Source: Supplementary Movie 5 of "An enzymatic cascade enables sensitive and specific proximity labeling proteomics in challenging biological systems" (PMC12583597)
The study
The authors work on proximity labeling with the peroxidase APEX2, which needs hydrogen peroxide (H2O2). They pair it with a D-amino acid oxidase (DAAO), which makes H2O2 from D-amino acids, and test the pair in cultured cells and Xenopus embryos.

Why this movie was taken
It follows peroxidase activity in live, serum-starved IMCD3 mouse kidney cells stably expressing APEX2-GFP and DAAO, both fused to a primary-cilium targeting sequence. Amplex UltraRed (AmUR, 50 µM), which peroxidases oxidise to fluorescent resorufin, is added with the DAAO substrate D-methionine (D-Met, 10 mM). Confocal imaging. Stills labelled "Before" and "After" show Cilia-APEX2 (GFP, left) and Resorufin (right), in greyscale; the upper panels enlarge the dashed boxes. The time lapse between them shows resorufin only, with substrate addition indicated. Scale bar 10 µm in the lower panels. The frame interval and total duration are not clearly stated for this file.

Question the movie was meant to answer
Does resorufin fluorescence change after AmUR and D-Met are added, and if so where in the cells and when?

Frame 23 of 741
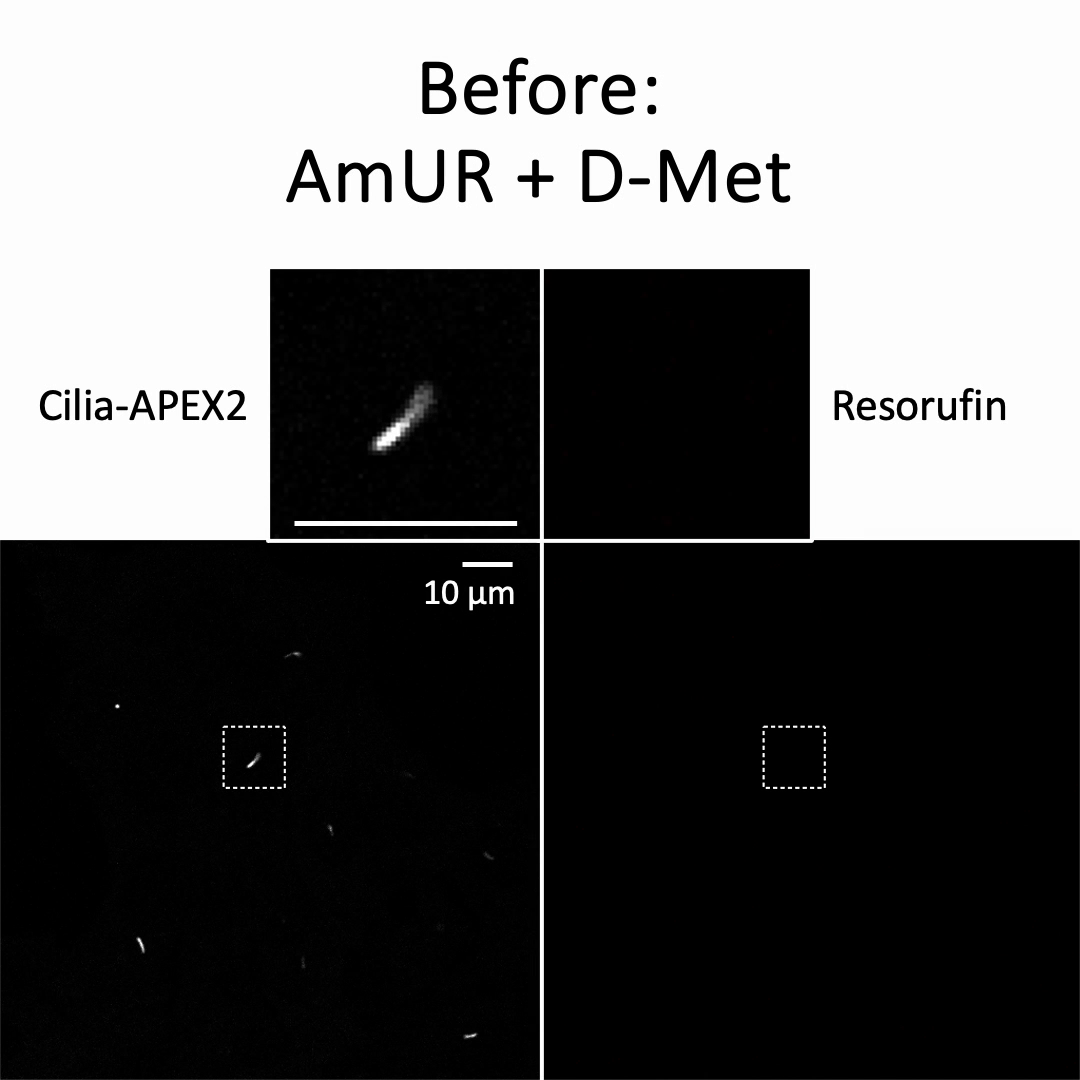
Serum-starved IMCD3 kidney cells leave the cell cycle and each builds a primary cilium, a thin membrane-covered antenna on a microtubule core, whose base restricts what enters from the cell body. Here the cilia carry both halves of an enzyme relay. DAAO oxidises a D-amino acid, passing electrons to oxygen to make H2O2, and APEX2, a heme peroxidase, uses that H2O2 to oxidise its substrate. Mammalian cells hold little D-methionine, so DAAO should stay nearly idle until it is supplied. AmUR then reports the second step, because a peroxidase must oxidise it to become fluorescent resorufin. The experiment asks whether H2O2 made locally is enough to drive APEX2 in living cilia, and whether the product stays there; resorufin is small and could diffuse away.

At this point the relay is assembled but unfed. APEX2-GFP is concentrated in scattered short rods, the enlarged one about 4 µm long, with little signal from the cell bodies, so targeting is efficient. Brightness varies between cilia and along the enlarged one, probably from differing expression and from tilt out of the confocal plane. The resorufin channel is dark even at these cilia, as expected without AmUR, so this sets the optical baseline but does not by itself show that the enzymes are inactive.

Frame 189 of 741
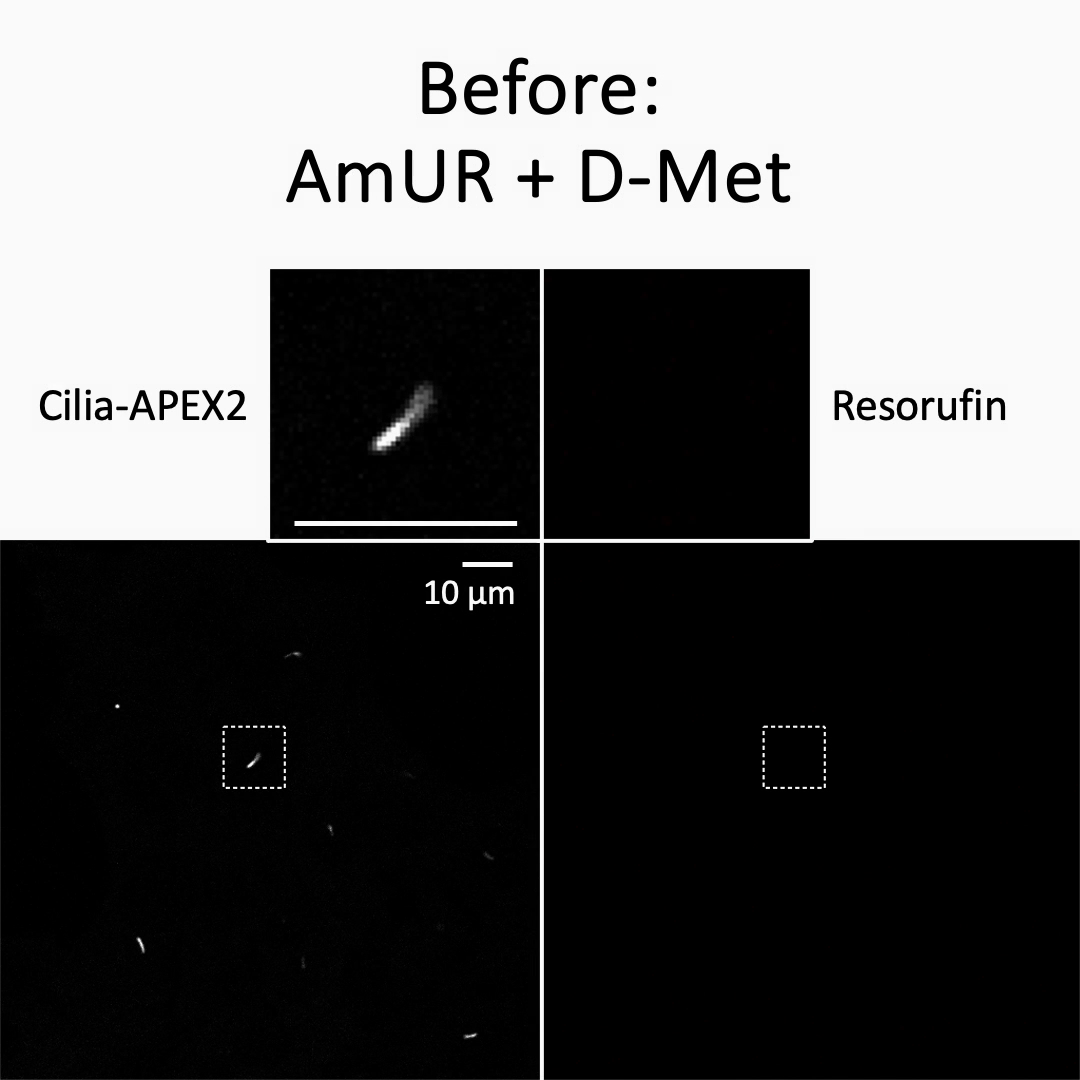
The ciliary relay is still unfed, and nothing in the cells has changed: the same cilia carry APEX2-GFP in the same places and at the same brightness, and the resorufin channel stays dark, including at the enlarged cilium. This is the "Before" still held on screen, so the match says nothing about how stable the cilia are or whether resorufin would stay absent over real time.

The still does fix where APEX2 sits, which the resorufin-only time lapse will not show. If the relay works, resorufin should first appear at these rods once AmUR and D-Met arrive. A rise across whole cells or the medium from the outset would instead suggest rapid escape of the product, or oxidation of AmUR away from the cilia.

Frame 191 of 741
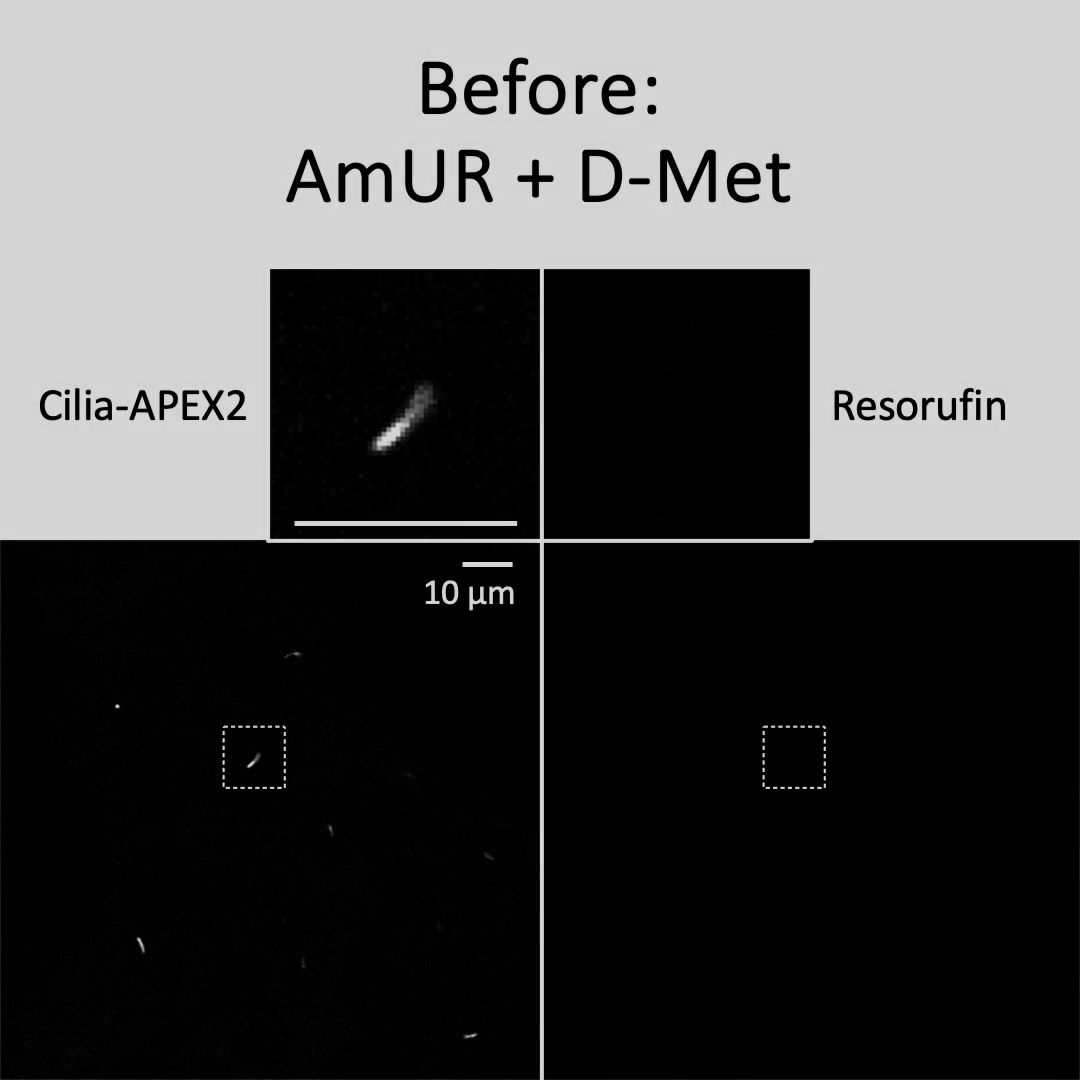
The ciliary relay is still waiting for substrate, and the cells have not changed. The same cilia carry APEX2-GFP in the same places, and the resorufin channel stays dark at the enlarged cilium and across the field. The slight dimming affects the whole picture, labels included, as the "Before" still fades out, so it does not mean that APEX2-GFP is bleaching or leaving the cilia.

The time lapse that probably follows can add what a still cannot, the delay between feeding and product. D-Met and AmUR must first reach the enzymes inside the cilium, and H2O2 must then outpace the cell's own peroxide-removing enzymes, so some lag before resorufin builds up would not be surprising.

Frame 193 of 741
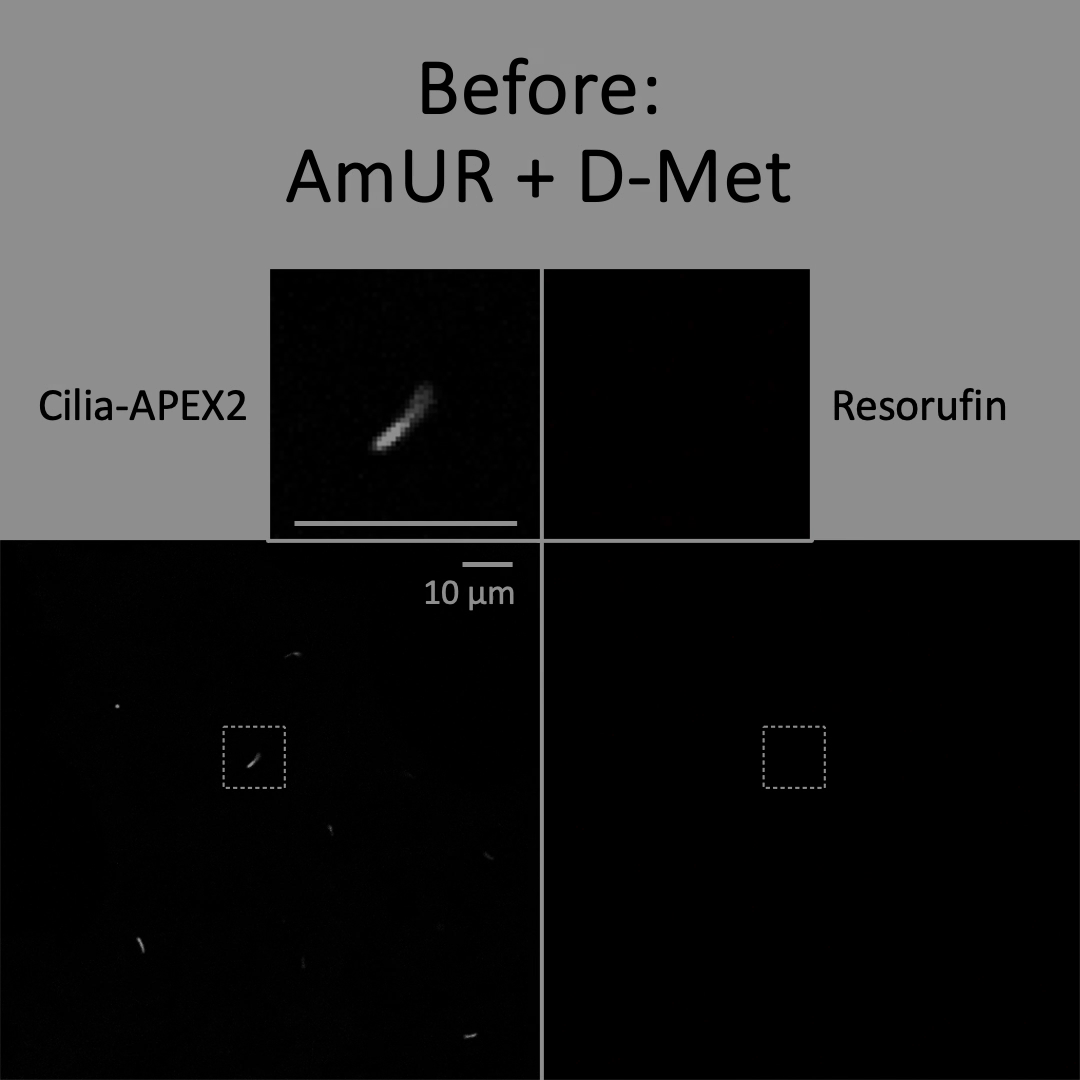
The ciliary relay has not changed and is still unfed: the same cilia carry APEX2-GFP in the same places, and no resorufin appears at the enlarged cilium or anywhere else. APEX2-GFP looks fainter only because the "Before" still is fading out, labels and scale bars included, so neither enzyme has been lost or switched on.

What this baseline leaves open is which ingredient is limiting. The cells lack both AmUR and added D-Met here, so the dark channel cannot tell whether peroxidase activity is held back for want of H2O2 or is simply unreported. Because the two are added together, a later rise in resorufin would fit DAAO feeding APEX2, but tying it to D-Met would need cells given AmUR alone, and tying it to the ciliary enzymes would need cells lacking DAAO or APEX2.

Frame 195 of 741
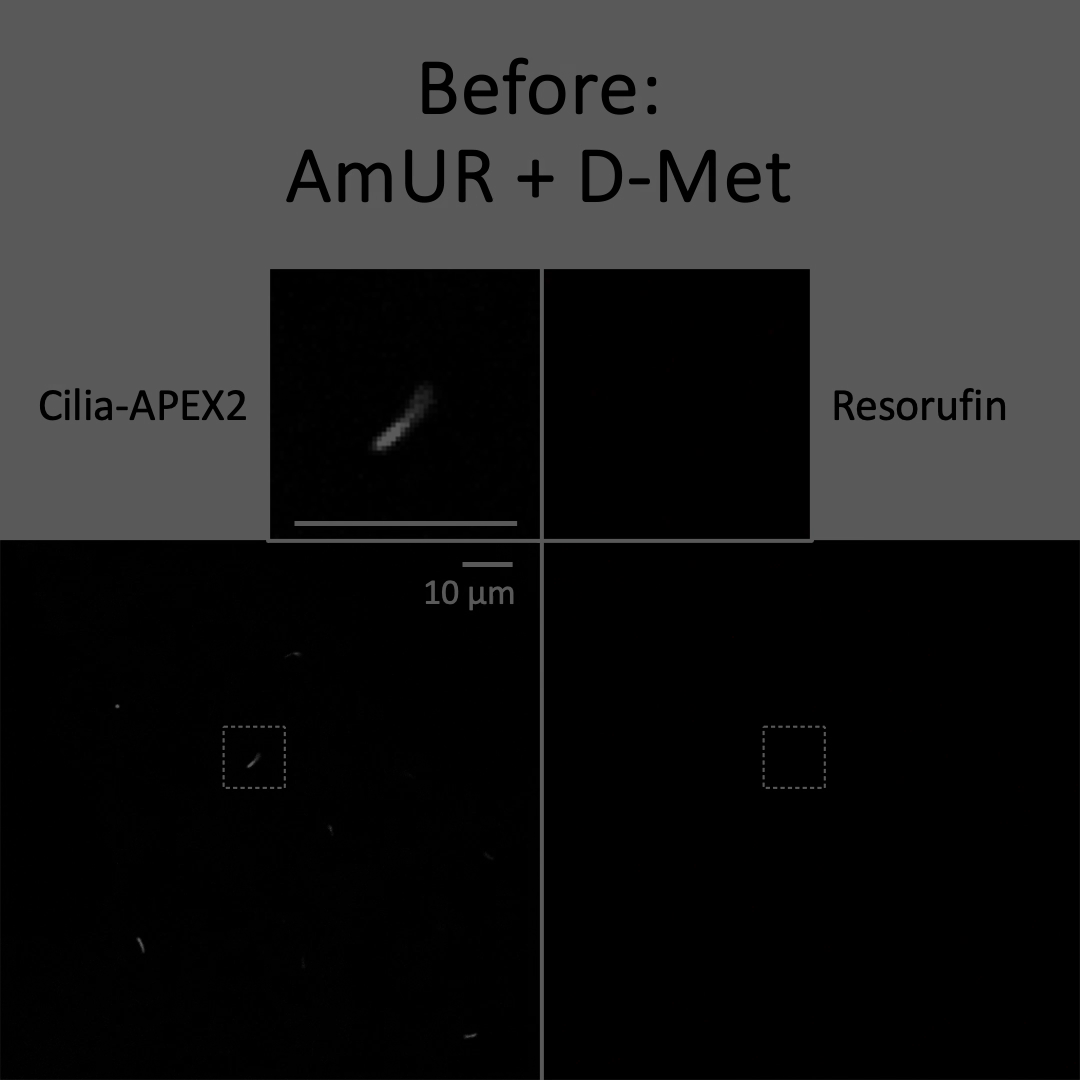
The ciliary relay did not change over this interval: the same cilia hold APEX2-GFP in the same places, and neither the enlarged cilium nor the surrounding cells show resorufin. APEX2-GFP looks fainter only because the "Before" still is fading further, labels included, so this tells us nothing about loss of the enzyme or its activity.

The unfed pattern leaves one point to carry forward. The cilia differ in APEX2-GFP brightness, and if APEX2 limits the reaction, the brighter ones should probably make resorufin faster; if DAAO or its H2O2 supply limits it, that match could be weak, since GFP reports only APEX2.

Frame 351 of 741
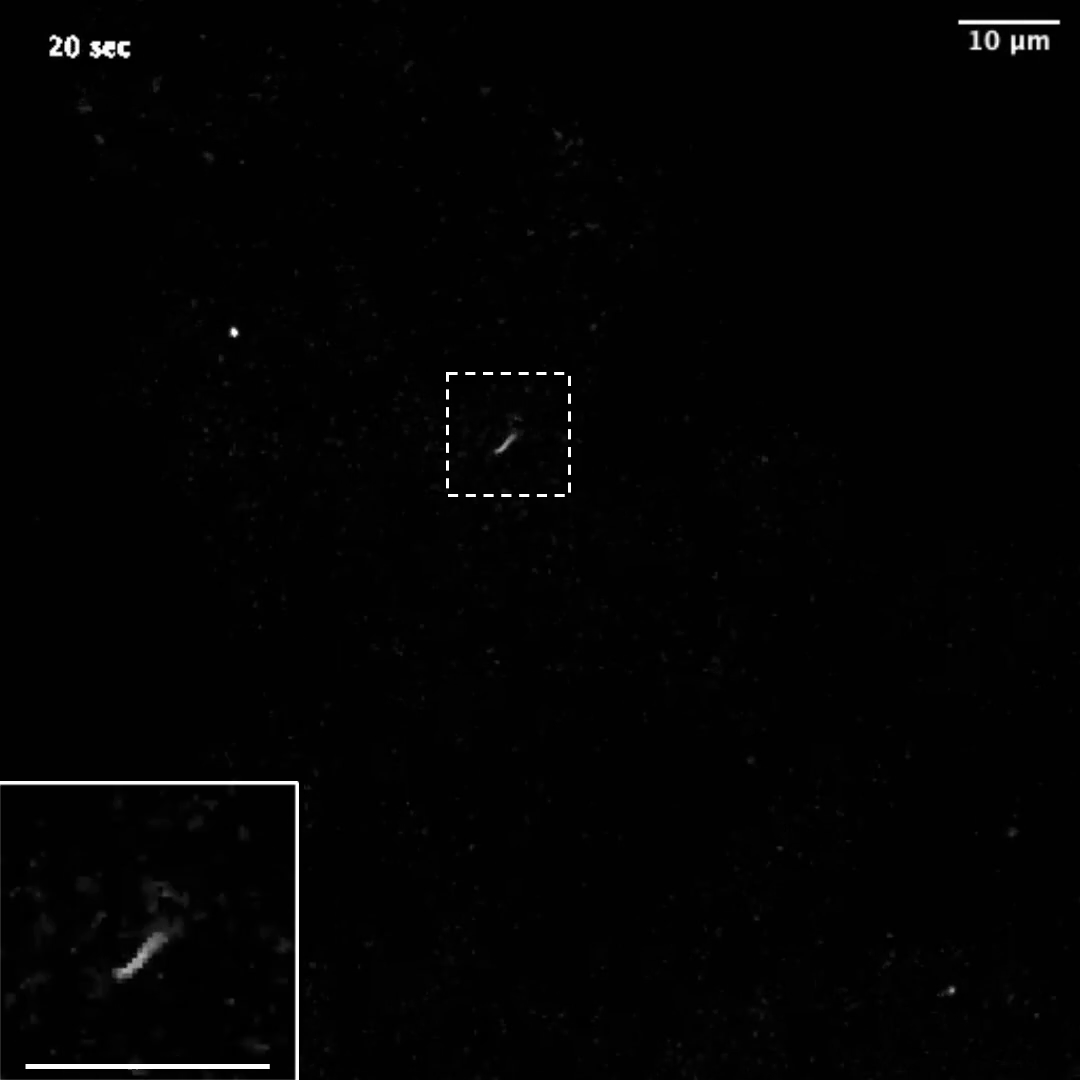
The relay has started. With AmUR and D-Met supplied, DAAO is probably making enough H2O2 for APEX2 to oxidise AmUR inside the cilium. The boxed cilium is still dark at 10 s, shows resorufin from about 12–14 s, first mainly at the end richest in APEX2-GFP, and by 20 s product fills the rod. Substrate arrival, H2O2 build-up and APEX2 turnover therefore take just over ten seconds together to give visible product; the frames cannot say which step sets the lag.

The order across cilia follows APEX2-GFP. The brightest ones in view, including a compact spot that may be a cilium seen end-on, gain resorufin within about 14 s, a moderately bright one by about 18–22 s, and the dim ones show little yet. That fits APEX2 amount setting the early rate, although DAAO may vary with it. The baseline was not wholly dark: the compact spot and a few specks were already faint at 0 s.

From about 18–20 s weak speckle appears over cell bodies but not over the cell-free areas. It may be escaped resorufin, a little mislocalised enzyme, or oxidation elsewhere; in other cultured cells, carboxylesterase converts the related Amplex Red without H2O2 [PMC4708625].

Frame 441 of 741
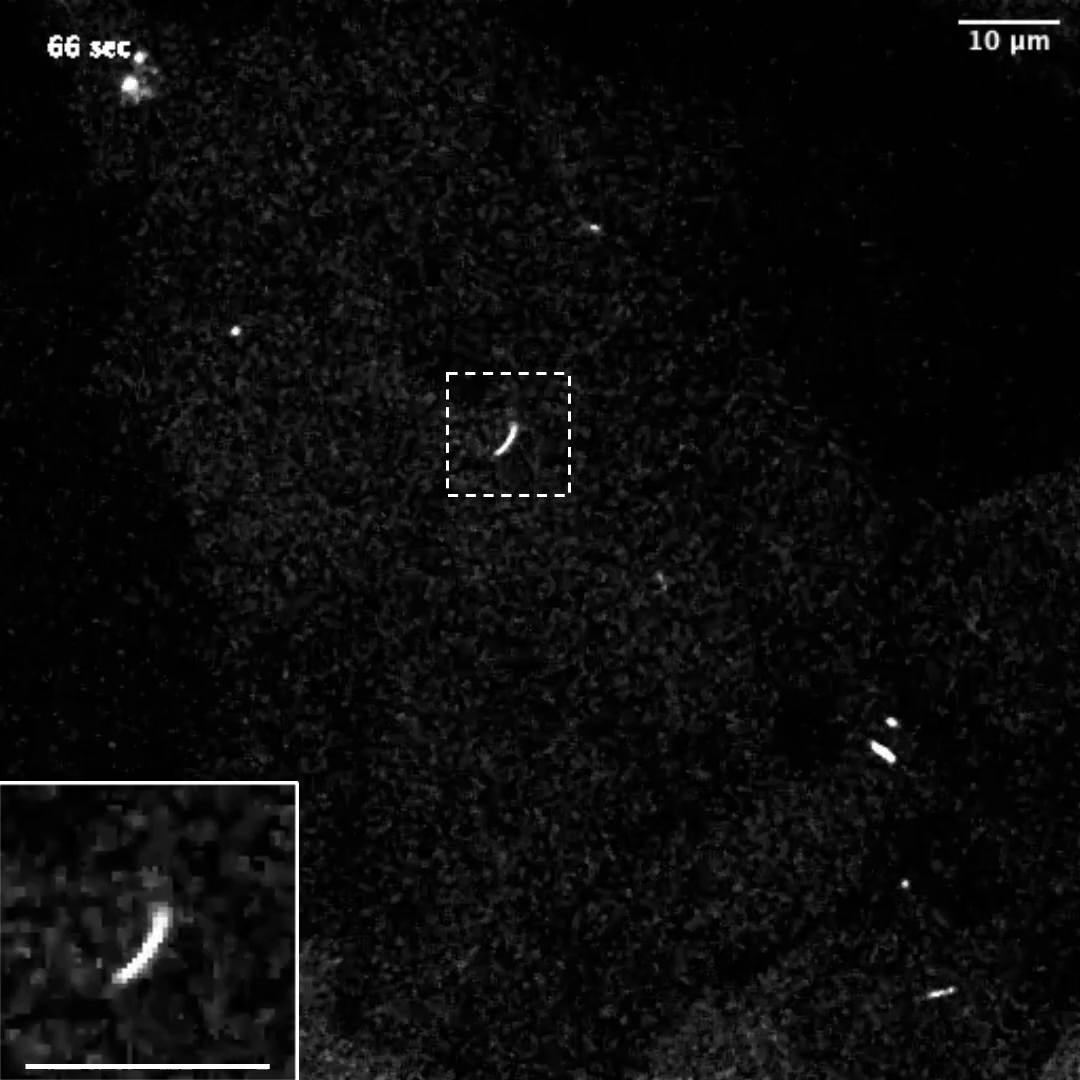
The ciliary relay keeps running, and its product builds up faster than it is lost. Resorufin in the boxed cilium climbs steeply until about 40 s and then sits near the display's ceiling, so a plateau in enzyme rate cannot be inferred. A free molecule this small should cross a few micrometres in well under a second, so the sharp ciliary signal implies continued production, or product held by binding or a slow exit. Dimmer APEX2-positive cilia join later, roughly in order of their APEX2-GFP, and by 66 s the ranking by product matches the ranking by enzyme closely.

Several other bodies do not fit this pattern. A rod and dot side by side, dark at 36 s and among the brightest objects by about 50 s, have no clear APEX2-GFP counterpart in the "Before" still. They could be cilia that were out of focus then, or debris or vesicles that oxidised or collected dye, so they cannot be counted as ciliary output.

A diffuse haze now fills the cell bodies, while the gaps between cells and the cell-free areas beside them stay dark until about 60 s. Product therefore gathers in cells before the medium. Yet some of the brightest cells show no cilium in the still, so leakage from cilia may not explain it all; oxidation inside the cells could contribute. The boxed cilium also becomes more curved, probably passively.

